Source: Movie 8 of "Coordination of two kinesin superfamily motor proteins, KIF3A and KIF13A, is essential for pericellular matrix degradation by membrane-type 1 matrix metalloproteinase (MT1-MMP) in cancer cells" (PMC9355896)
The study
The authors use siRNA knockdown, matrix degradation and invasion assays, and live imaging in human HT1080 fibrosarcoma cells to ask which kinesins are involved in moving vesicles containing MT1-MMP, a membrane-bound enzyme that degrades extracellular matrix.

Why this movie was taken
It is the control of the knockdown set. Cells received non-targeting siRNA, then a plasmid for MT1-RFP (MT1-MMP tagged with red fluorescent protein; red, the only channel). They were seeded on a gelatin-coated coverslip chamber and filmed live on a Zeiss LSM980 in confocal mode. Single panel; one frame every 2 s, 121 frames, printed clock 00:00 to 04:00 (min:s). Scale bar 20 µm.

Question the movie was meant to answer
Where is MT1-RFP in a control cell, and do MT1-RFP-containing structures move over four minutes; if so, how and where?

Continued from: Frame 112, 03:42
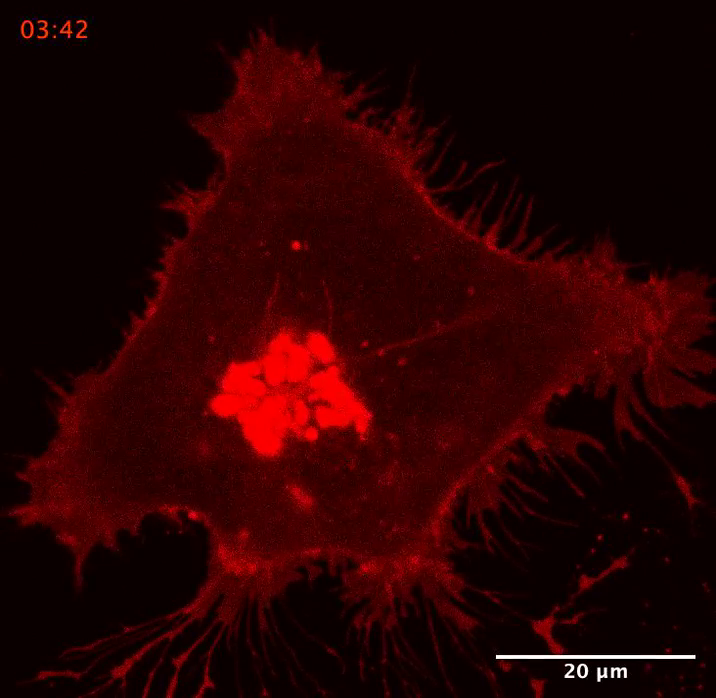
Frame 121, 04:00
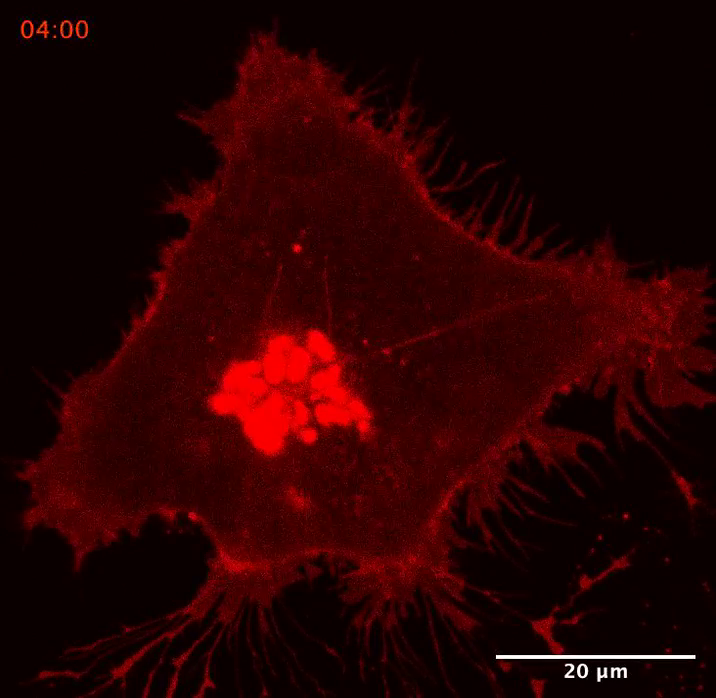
The cell keeps drawing its long MT1-RFP tubule outward, carrying the tip to the base of the right-hand extension. The tip gains about 6 µm in 18 s, averaging 0.35 µm/s, and seems to stall at the very end. The tubule's inner part stays in place, and a faint line still joins it to the cluster's flank at 04:00. It is therefore lengthening from the cluster rather than travelling as a detached carrier, although a break too small to resolve can't be excluded. The bead near its inner end is the punctum that has sat there throughout, so it need not belong to the tubule. Kinesin pulling at the tip is probable.

The two tubules toward the top also lengthen, by about 1 and 2.5 µm overall. The first recoils slightly after 03:54, while the second gains most by 03:46 and then holds, as expected of tubules under tension. Neither releases a visible carrier.

By the end of this control recording, most MT1-RFP is still in the perinuclear cluster and at the surface. A minority of puncta make short stop-and-go runs in either direction, and the largest transport is tubule extension. No fusion with the plasma membrane is seen, and this movie alone can't say which kinesin acts.

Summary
This HT1080 cell keeps most MT1-RFP in a perinuclear cluster and at the plasma membrane for all four minutes, and moves a minority of it in small carriers and tubules. In macrophages, kinesins-1 and -2 drive MT1-MMP vesicles outward and dynein drives them inward, at about 0.35 µm/s near the periphery [PMC10494930]. Here one punctum stepped about 2 µm outward by 00:18, paused, then reversed repeatedly. Others ran inward: one about 3 µm at 01:34–01:54, another about 7 µm in several steps between 02:24 and 03:42, and probably a third, 2.7 µm to the cluster's edge, at 02:54–02:56. One ran just over 3 µm outward at 03:16–03:22. Many only jittered.

The largest movements were by tubules. At 01:00–01:08 a body left the cluster's upper right flank at up to 1.5 µm/s, trailing a tubule. It stretched into a separate streak by 01:16 and faded by about 01:28. Another tubule formed on the same flank by 02:56, crept, then advanced about 10 µm between 03:22 and 03:42 and about 6 µm more by 04:00. Two others grew toward the top of the cell. Motors pulling membrane along microtubules probably drove this. Ruffles remodelled the margin, while retraction fibres barely moved. Several lobes of the cluster faded and returned, probably by crossing the optical section.

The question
The movie answers partly. Location is clear: MT1-RFP lies in the perinuclear cluster, at the margin and its protrusions, and in sparse puncta (00:00, 00:54, 02:12). Movement is also clear: a few puncta make stop-and-go runs in either direction (00:00–00:18, 01:34–01:54, 02:24–02:48, 03:16–03:22), and tubules extend outward from the cluster at about 0.3–1 µm/s (03:22–04:00, compare 03:02 with 04:00). The longest tubule reaches the base of the right-hand extension. Release of a carrier is suggested at 01:14–01:16 but not proven, and fusion with the plasma membrane is not seen. Motors, microtubules and compartment identity are unlabelled, and one control cell cannot show a kinesin's role.

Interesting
Tubules arise repeatedly from the cluster's upper right flank (01:08, 02:28, 02:56, 03:42), toward the right-hand extension, while puncta travel inward through the same region. This could be a stable exit site on a favoured microtubule bundle that serves both directions. I am moderately sure of the recurrence, less of the cause. Imaging microtubules with Golgi and RAB7 or RAB11 markers, then adding nocodazole, would test it.

Three tubules lengthen together after about 03:22, following minutes of sparser transport. A shared change in motor recruitment or membrane tension might trigger such bursts, but chance or a focus shift is possible, so confidence is low. Fast volumetric imaging of many cells, counting tubules per minute, would decide.

Labelled fragments lie beyond the margin and stay almost fixed from 00:00 to 04:00. If this cell shed them, they could leave protease on the matrix. Their immobility is clear; their origin is uncertain, and a neighbour may own them. Longer imaging on fluorescent gelatin, with a catalytically inactive MT1-MMP control, would test origin and local degradation.

